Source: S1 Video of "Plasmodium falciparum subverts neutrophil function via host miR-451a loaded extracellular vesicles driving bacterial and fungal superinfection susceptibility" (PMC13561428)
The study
The authors collect extracellular vesicles released by cultured P. falciparum-infected red blood cells (iRBC-EVs), give them to neutrophils from healthy human donors, and test neutrophil functions, including migration in microfluidic devices.

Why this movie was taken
It belongs to the chemotaxis assay. Freshly isolated neutrophils are loaded in a device with an egg-shaped chamber, a round inner reservoir (about 200 µm wide) and one narrow connecting channel (about 125 µm long, 10 µm wide). The chemoattractant is fMLP (100 nM in the assay), with its source in the inner reservoir. Blue is Hoechst (nuclei), over a transmitted-light image. The caption says circles mark cells with iRBC-EVs; none are evident in the first and last frames, and the treatment is not printed. Single panel. The clock runs from 00:00 to 06:00 h:min over 73 frames, about 5 min apart (the caption says 4 min). Red scale bar 50 µm.

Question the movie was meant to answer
How do the neutrophils behave over time in the fMLP gradient, and where in the device are they found?

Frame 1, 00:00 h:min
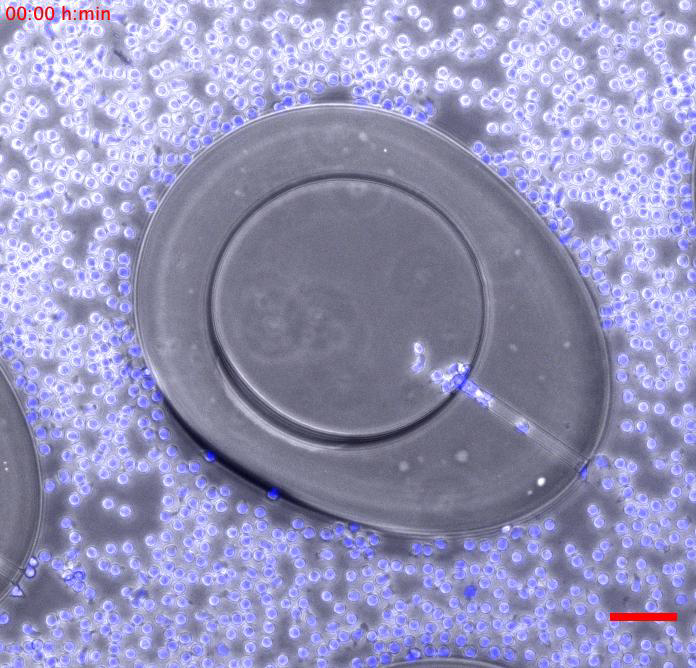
Human neutrophils are set up here to read a chemical gradient. They normally detect fMLP, a formylated peptide that mimics bacterial and mitochondrial debris, through the Gi-coupled receptor FPR1. In neutrophils generally, this drives Rac-dependent actin growth at the front and RhoA-myosin contraction at the rear, so a round cell polarises and crawls. Because fMLP comes from the inner reservoir, the narrow channel is the direct route to it, and a cell must squeeze its body and flexible lobed nucleus through. The study asks whether iRBC-EVs alter this response, but the treatment here is not stated and no EV-carrying cells are evident.

Most neutrophils still look unpolarised: outside the chamber they lie as a dense carpet of round, Hoechst-positive cells, without obvious fronts or tails. A minority are already inside, with cells strung along the channel, a cluster at its inner mouth and a small elongated group just beyond. One cell sits at the outer entrance, and a wedge-shaped cell occupies a neighbouring chamber's entrance. Chemotaxis probably began before the clock started, although loading flow could have carried some cells in. The cluster might reflect crowding at the exit or neutrophil-to-neutrophil signalling such as LTB4 release; one frame cannot distinguish these.

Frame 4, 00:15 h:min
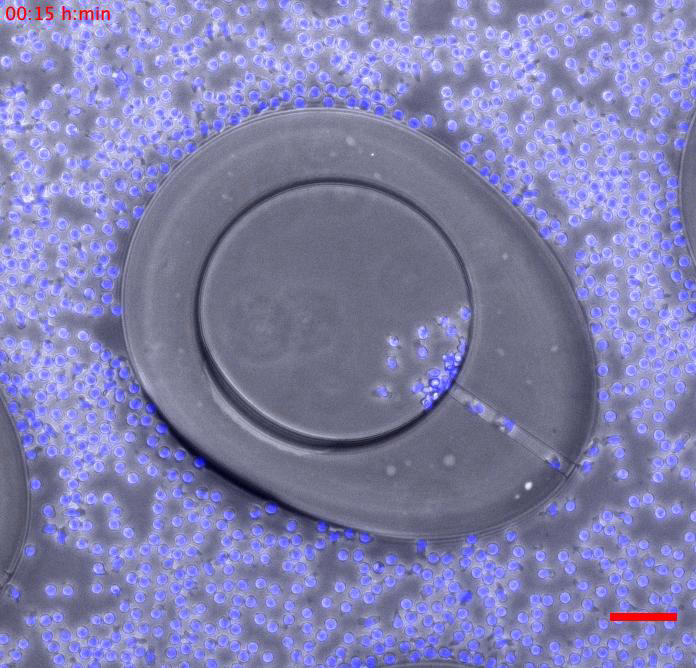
Neutrophils are now actively feeding from the carpet through the channel into the fMLP reservoir, where their number has roughly doubled. Recruitment looks local: by 00:05 cells outside the entrance have elongated, and successive cells then occupy the channel, most densely around 00:10. The ground beside the entrance stays sparse, while cells farther around the chamber remain mostly round. This fits fMLP leaking from the mouth and polarising only nearby cells, and continued entry by elongated cells makes loading flow a weaker explanation. The channel's occupants change between frames, consistent with transit in minutes, typical of neutrophils, although individuals cannot be followed securely.

Inside, some cells scatter into the reservoir while others stay packed at the inner mouth and spread along its wall. Probably the gradient flattens near the source, so cells lose a clear direction. Adhesion or LTB4 signalling could also hold the cluster together, but its growth alone cannot separate these from simple crowding.

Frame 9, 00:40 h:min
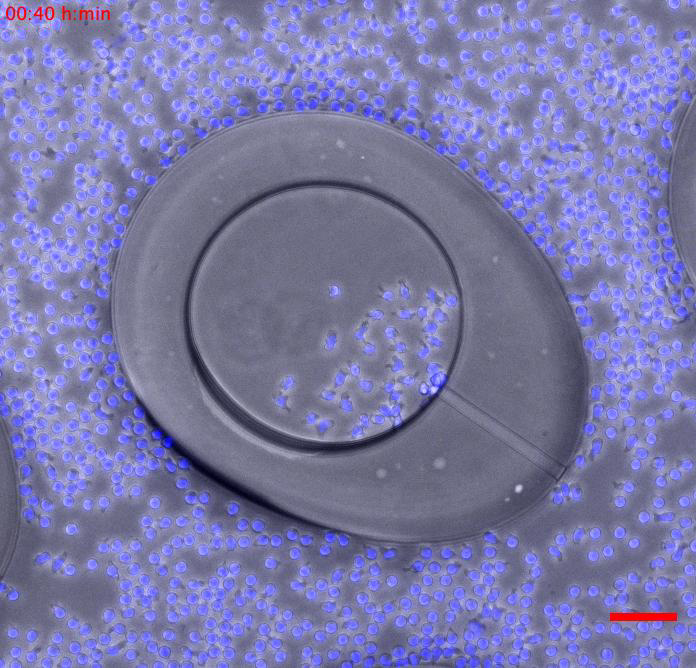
Neutrophils are still being recruited, but the feed through the channel has just paused, while those already in the reservoir are crawling apart. Cells occupied the channel up to 00:35, and by 00:40 it is empty. If the outermost of the last occupants went inward, it covered at least 70 µm within 5 min, or 14 µm/min, close to the 15 µm/min reported for human neutrophils migrating to fMLF in microfluidic mazes (PMC5789854). The ground outside the entrance has thinned, so local supply is probably limiting. A weakening fMLP gradient is possible too, but a small group has gathered beside the entrance, so attraction may persist.

Inside, cell number has risen to roughly 43, nearly one new cell a minute since the start, and the packed cluster has largely loosened into separate, often elongated cells over the nearer half of the reservoir, with one near its centre. This fits fMLP-stimulated motility with little directional cue, and makes crowding at the exit likelier than stable adhesion or LTB4-driven swarming. A small clump remains at the inner mouth, perhaps recent arrivals.

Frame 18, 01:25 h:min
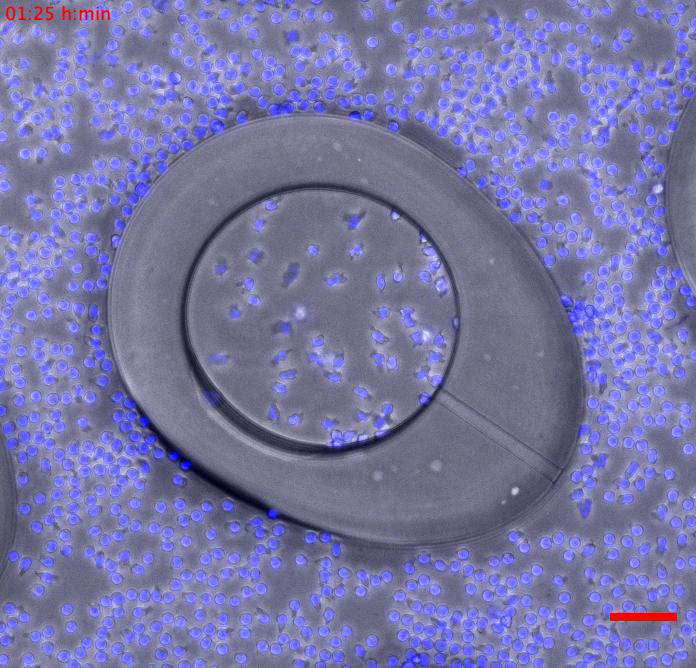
Neutrophils are still feeding steadily into the reservoir, at less than half the early rate, and the roughly 57 cells inside now explore all of it. The pause at 00:40 was brief: at least one cell occupies the channel in every frame from 00:45 to 01:20, before it empties again at 01:25. The reservoir has gained about 14 cells in 45 min, one every three minutes or so, so most of this traffic must be inward and some attraction toward fMLP persists, although individual crossings cannot be followed. The ground near the entrance, sparse until about 01:00, is refilling by 01:25, so local supply no longer looks like the only limit; the gradient could also be weakening.

Inside, elongated cells cross the centre by about 00:55 and reach the far side by 01:10, then thin out fairly evenly, with some following the wall. This strengthens the case for chemokinesis with little directional cue.

Outside, my earlier picture of polarisation confined to the entrance now looks too narrow: gaps in the carpet shift, and small clumps form against the outer wall, well away from the channel. They change within minutes, so they could be brief LTB4-driven gatherings or just adhesive contacts between motile cells.

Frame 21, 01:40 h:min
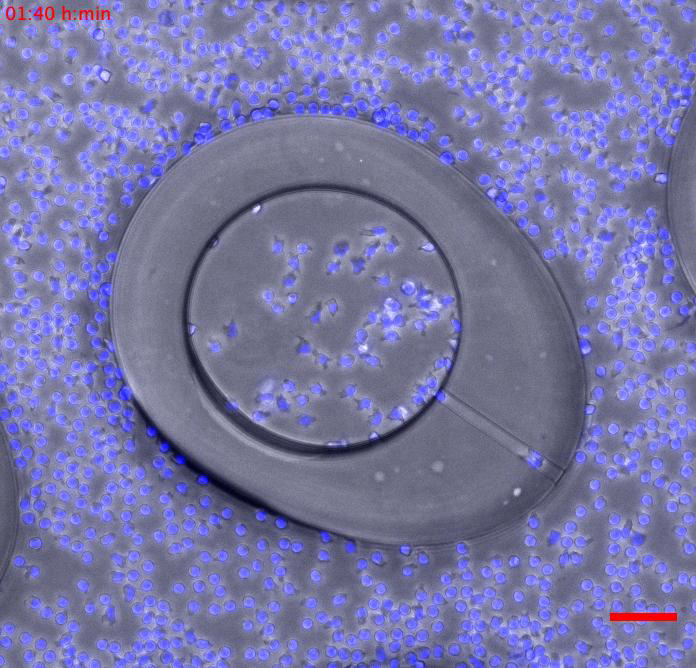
Neutrophils inside the reservoir are gathering again, while recruitment continues in bursts. Between 01:35 and 01:40, scattered cells draw into a loose cluster of roughly 15 near the wall, well to one side of the inner channel mouth, and the opposite side of the reservoir thins out. Crowding at the exit cannot easily explain this, so my 01:25 picture of even dispersal with little directional cue was too simple. Local LTB4 relay, perhaps triggered by a damaged cell, or adhesion between cells meeting by chance could each produce it; persistence and growth would favour relay.

The channel, empty at 01:25, holds about five cells strung along it at 01:30. By 01:35 three remain, one at the inner end and two at the outer end, and by 01:40 one is at the inner mouth and another in the outer quarter. Elongated cells outside the entrance at 01:25 probably supplied the burst, and the reservoir count has risen from about 57 to the low 60s, so at least part of it went inward; some outward traffic is possible. Outside, the clump against the outer wall beside the channel side dissolves within 5 min, suggesting weak, reversible contacts.

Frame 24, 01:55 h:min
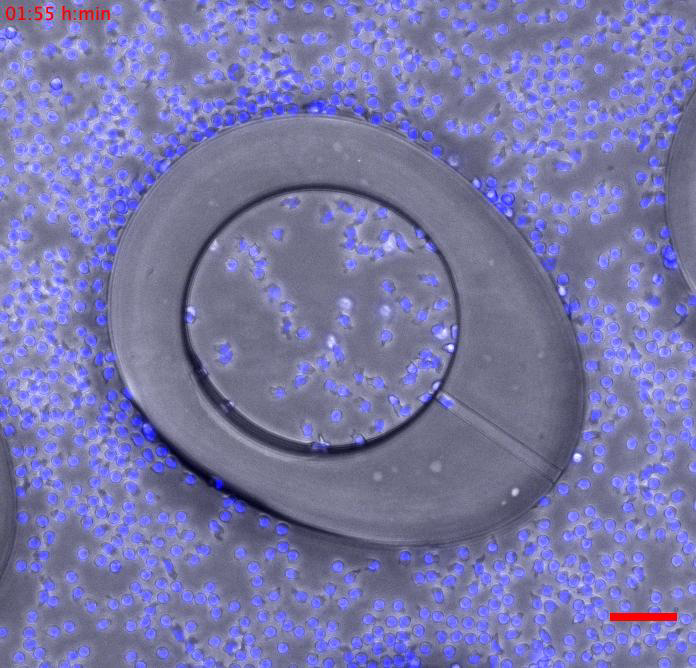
Neutrophils inside the reservoir have undone their gathering: the cluster of about 15 shrinks to a few tightly packed cells by 01:45 and is largely dispersed by 01:50. A sustained LTB4 relay should have kept drawing cells in, so brief adhesion or a weak, self-limiting signal now fits better. By 01:55 elongated cells form small new groups, one farther along the wall and another by the inner mouth, so contacts seem to form and break while cells stay motile.

The recent burst added cells in earnest: about 67 are inside by 01:45, roughly ten more than at 01:25, so directed entry toward fMLP is still working, and the total then holds at 67 to 68. Not every cell completes the passage. The occupant of the outer channel lies about 14 µm nearer the outer entrance at 01:45, and the channel is empty at 01:50, so it may have left outward. Another cell is at the inner end by 01:55, but whether it is arriving or leaving is unclear.

Outside, one clump on the outer wall recurs at nearly the same place throughout, with changing shape, so some contacts there outlast my earlier 5 min estimate.

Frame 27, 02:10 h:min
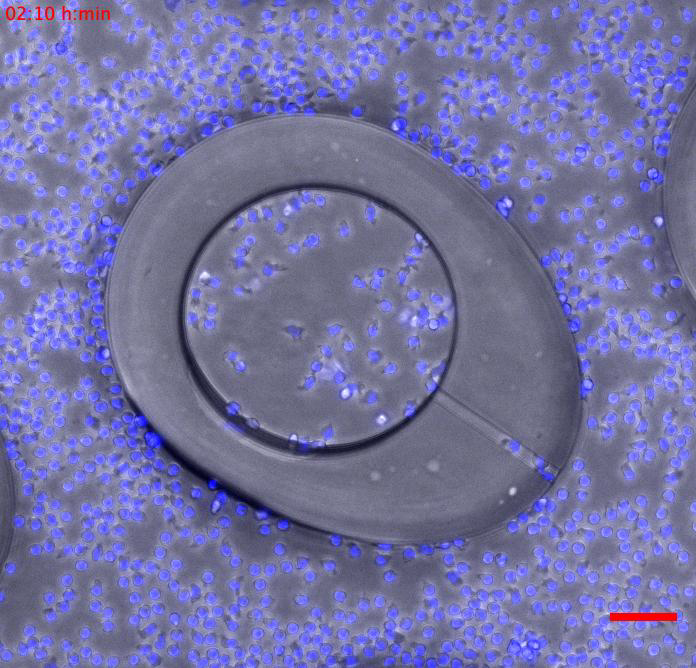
Neutrophil exchange between carpet and reservoir is briefly balanced: cells still use the channel, but about 67 remain inside, with no clear net gain since 01:45. At 02:00 one cell sits at the channel's inner end and another in its outer half. A cell occupies much the same outer position at 02:05 and 02:10, when another is near the outer end. This could be one stalled cell or successive cells passing through, in either direction, so renewed inward recruitment cannot be assumed.

Inside, polarised cells keep regrouping within minutes: a loose group lies toward the inner mouth at 02:00 and 02:05, and by 02:10 there are separate small groups, one by the wall. This supports brief contacts over a sustained swarm.

On the outer wall, the recurring clump shrinks, regrows by 02:05, then falls to a few tight, Hoechst-bright cells. These could be a sticky or dying core that repeatedly attracts neighbours, perhaps through LTB4, although stacked nuclei would also look bright.

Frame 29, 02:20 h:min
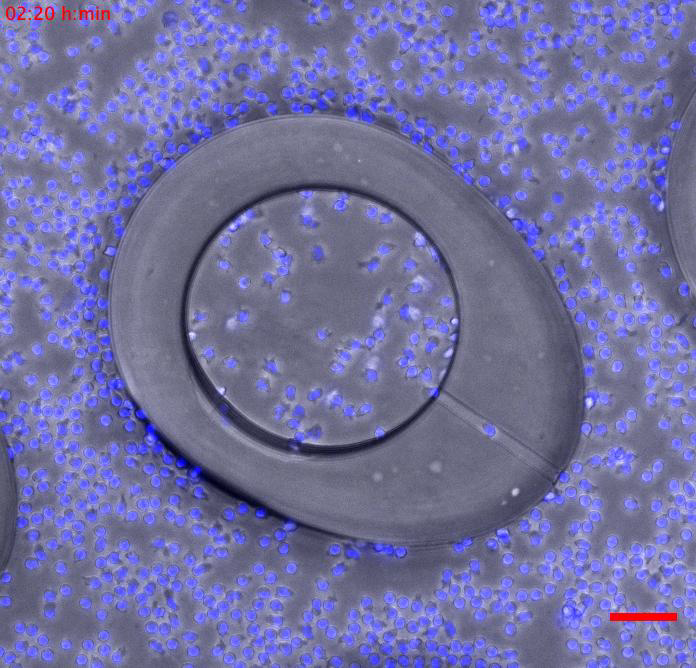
Neutrophils are probably moving inward again. The cell in the outer channel at 02:10 is gone by 02:15, when one sits at the inner end. A cell waits at the outer entrance at 02:15, and by 02:20 one is in the inner half and another at the inner mouth. Read as inward travel, both steps are about 60 µm in 5 min, or 12 µm/min, normal for a squeezing neutrophil. The mid-channel cell could instead be the inner-end cell backing out. Reservoir numbers have edged up from about 67 to 72, which favours inward travel, although crowded and out-of-focus cells blur the count by a few.

Inside, a group of several cells near the wall far from the channel at 02:15 has broken up by 02:20, which again favours brief contacts between motile cells.

On the outer wall, the tight Hoechst-bright core has gone by 02:15, while cells gather farther along the wall; by 02:20 a clump has re-formed near the old site. This weakens my idea of a fixed dying core: a sticky or sheltered stretch of wall, or short-lived LTB4 signalling, fits better.

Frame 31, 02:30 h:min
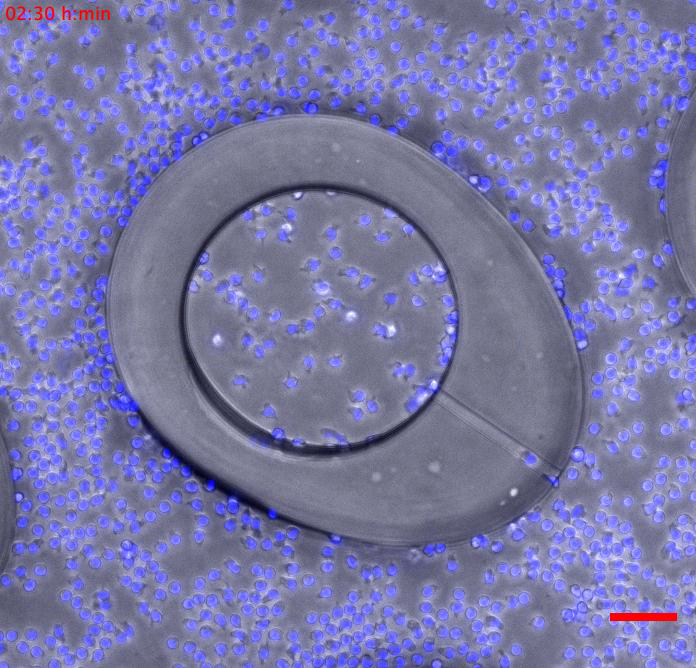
The neutrophils in the channel have ambiguous direction here, hesitating in one step and changing place in the next. The cell in the channel's inner half sits about 8 µm farther out at 02:25; by 02:30 one is near the outer end, with another at the entrance. If this is one cell, it crawled outward and then covered roughly 30 µm, against the presumed fMLP gradient, which a flattened gradient or FPR1 desensitisation could allow. Equally, it turned and entered the reservoir, about 56 µm away, and two carpet cells replaced it; that would need about 11 µm/min, a usual speed here. The reservoir holds roughly 72 cells, level since 02:20, which does not separate the two readings.

Inside, a tight string of cells near the centre at 02:25 and a group by the wall opposite it both disperse within 5 min, while cells come to line the wall beside the inner mouth. Contacts still look brief, and the wall may simply guide crawling cells.

Outside, clumps shift along the chamber wall, and cells also bunch on the neighbouring chamber, favouring a general wall effect over one special sticky site.

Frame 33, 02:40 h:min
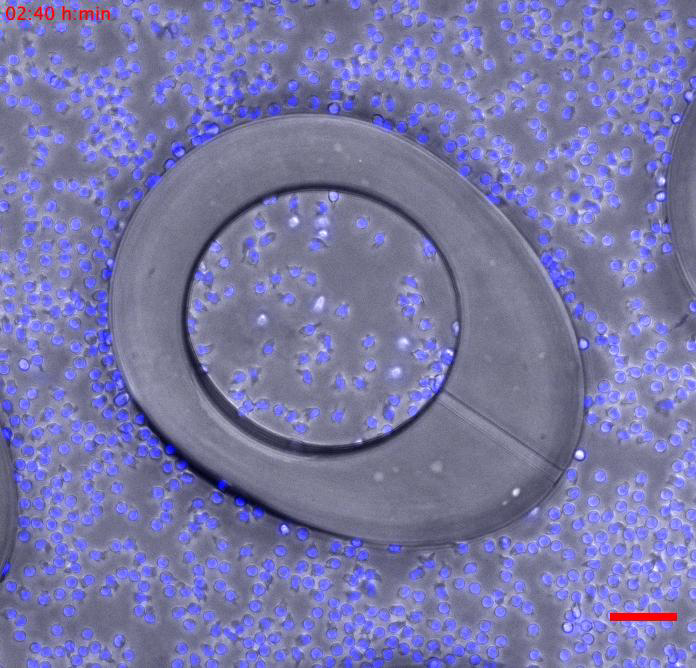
Two neutrophils probably crawled into the reservoir, so inward attraction persists. The pair at the outer end and entrance at 02:30 is replaced at 02:35 by a pair at the inner end and mid-channel, and the channel is empty by 02:40. If these are the same cells, each advanced about 60 to 70 µm in 5 min, or 12 to 14 µm/min, again normal for squeezing neutrophils. With them the reservoir reaches roughly 75 cells, some 18 more than at 01:25, so directed entry has slowed but has not stopped.

Inside, a loose group on the far side at 02:35 has spread out by 02:40, while cells pack around the inner mouth. Arrivals alone cannot supply that many, so resident cells must have joined, through wall guidance, adhesion or brief LTB4 signalling.

Outside, one wall clump tightens, then spreads along the wall without leaving, while the bunch on the neighbouring chamber loosens; contact lifetimes clearly vary.

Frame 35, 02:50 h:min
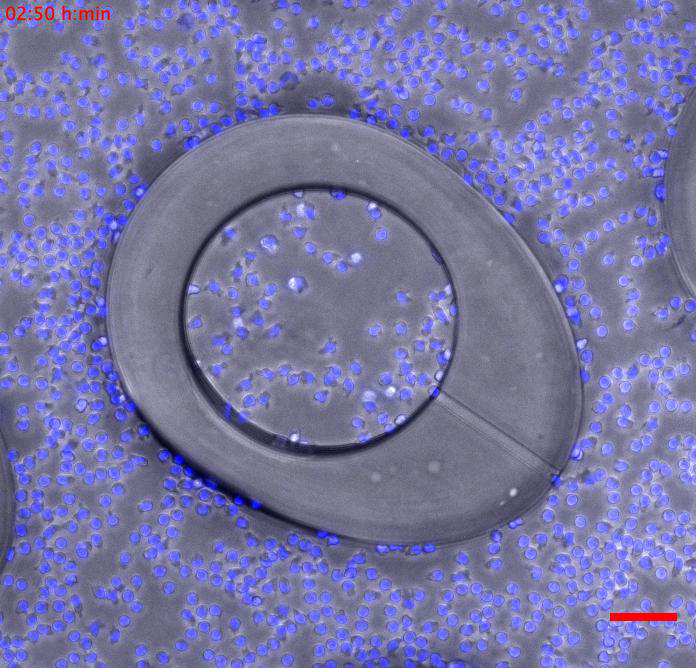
Neutrophils in the reservoir keep redistributing, with no proven channel crossing. The channel is empty at 02:40; a cell sits at its inner mouth at 02:45 and again at 02:50, when another is at its outer entrance with nothing between them. The outer cell shows that carpet cells still reach the entrance, but the inner one could be a resident, an arrival or a cell about to leave. Roughly 77 cells are inside.

The pack around the inner mouth loosens by 02:45. By 02:50 elongated cells line the nearby wall and form a loose band across the nearer half, leaving the centre sparse. This again fits motile cells guided by walls and brief contacts, perhaps with weak LTB4 signalling. A few rounder, hazy-bright cells probably sit above the others or have partly detached; brightness alone cannot show death or NET release.

Outside, the clump on the wall flanking the channel side spreads out, while about ten cells bunch on the opposite wall by 02:50. Gathering therefore still shifts between sites within minutes.

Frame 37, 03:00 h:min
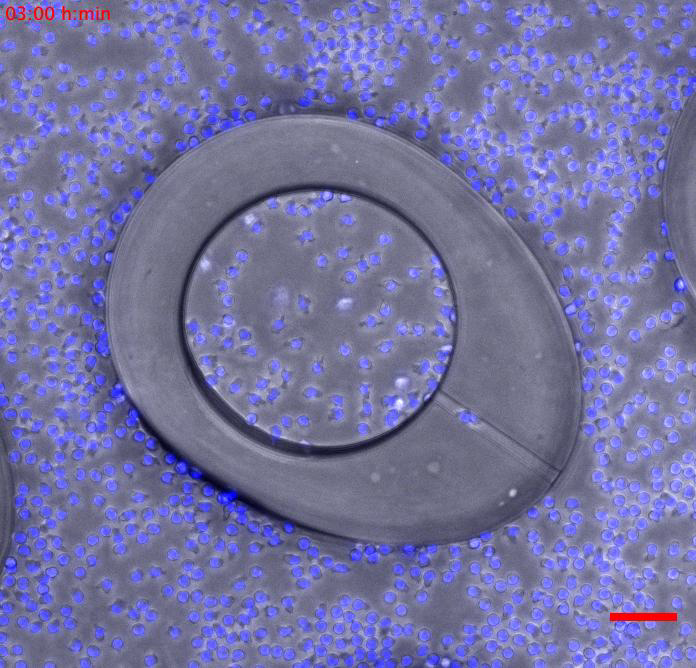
At least one neutrophil from the carpet is probably still entering, so some inward attraction remains after three hours. The cell at the outer entrance is replaced by one in the outer half at 02:55, and the inner third holds one or two nuclei by 03:00. As one cell's path, this is about 80 µm in 10 min, slightly slower than earlier crossings. The cell at the inner end at 02:55 might instead have backed outward, so this crossing is uncertain; about 78 cells are inside, almost twice as many as at 00:40.

Inside, polarised cells form a rosette around a bright cell near the wall at 02:55, then disperse, filling the formerly sparse centre by 03:00. A stressed cell could have released a short-lived attractant such as LTB4, but chance contact would look similar. One bright body is now diffuse, probably floating above focus.

Outside, the wall bunch tightens, then loosens, while a dense patch appears in open carpet. Walls therefore cannot explain all the gathering, as I suggested at 02:30; contacts or local signalling must contribute.

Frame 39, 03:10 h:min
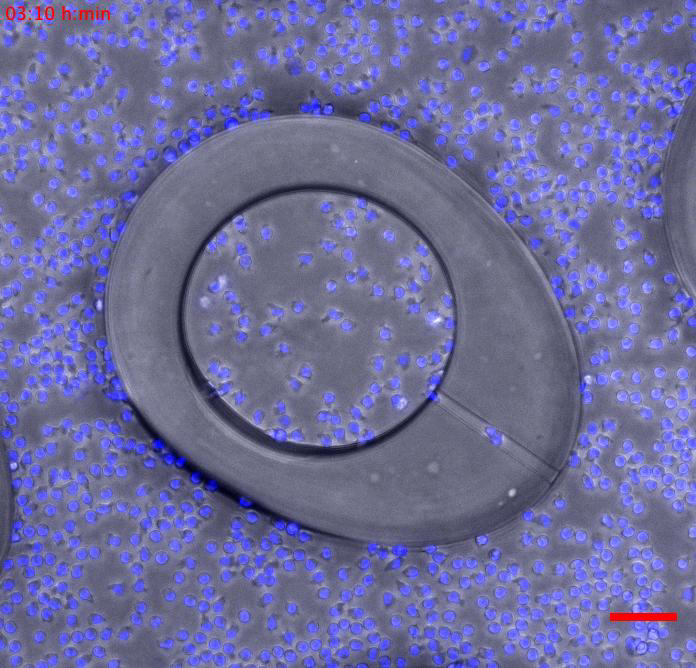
At least one neutrophil in the channel now looks stalled or slowly backing out, so the entry I thought probable at 03:00 is doubtful. The nuclear signal in the inner third shifts outward by 03:05, when it resolves into two parts, and by 03:10 one cell sits near mid-channel with another at the inner mouth. As one cell's path, this is about 25 µm in 10 min, or 2 to 3 µm/min, well below earlier apparent crossings. A weak gradient or FPR1 desensitisation could explain such hesitation. Alternatively, two cells parted and one entered. Reservoir numbers stay between 75 and 80, with no clear net recruitment.

Inside, polarised cells keep rearranging, again with a sparse centre and small groups along the walls. Most bright bodies change place, while one near the inner mouth persists, perhaps a rounded or less motile cell.

Outside, the open-carpet patch and one wall clump loosen, while other cells crowd beside a newly opened gap, so local gathering stays reversible even without net migration inward.

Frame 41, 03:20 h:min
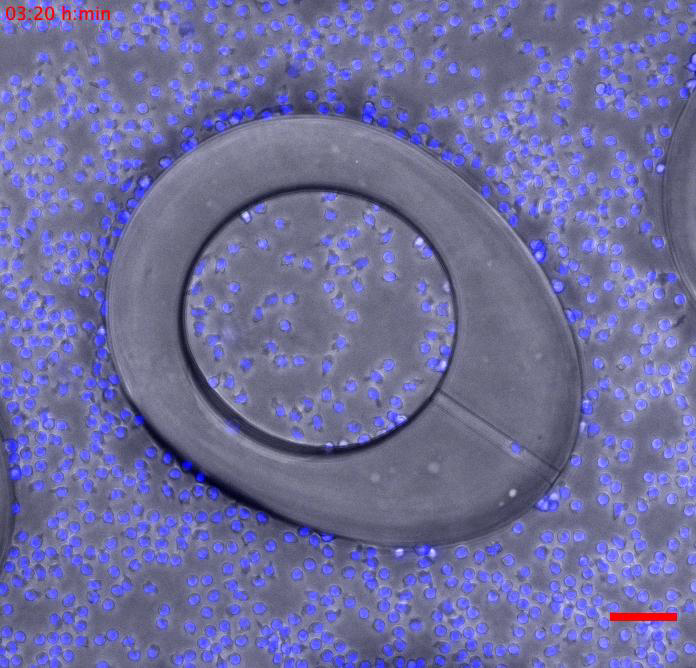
At least one neutrophil in the channel is probably backing slowly out, so the outward reading at 03:10 gains support. The mid-channel cell lies about 18 µm farther out at 03:15, roughly 3 to 4 µm/min, then barely moves by 03:20. Such slow, stop-and-go travel fits weak guidance by fMLP, perhaps from a flattened gradient or FPR1 desensitisation. An incoming replacement remains possible. Several carpet cells clump at the outer entrance at 03:15 and lie just beside it by 03:20, so reaching the entrance does not ensure entry; whether the channel's occupant blocks them is a guess. Reservoir numbers hold just below 80, level since 03:00.

Inside, cells line the wall beside the inner mouth at 03:15, then spread more widely. The bright body nearby lies about 10 to 15 µm away by 03:20, so it may be a slow cell rather than a fixed one.

Outside, a wall group gathers by 03:15 and tightens by 03:20, while another open-carpet patch forms, consistent with contact or local LTB4 signalling.

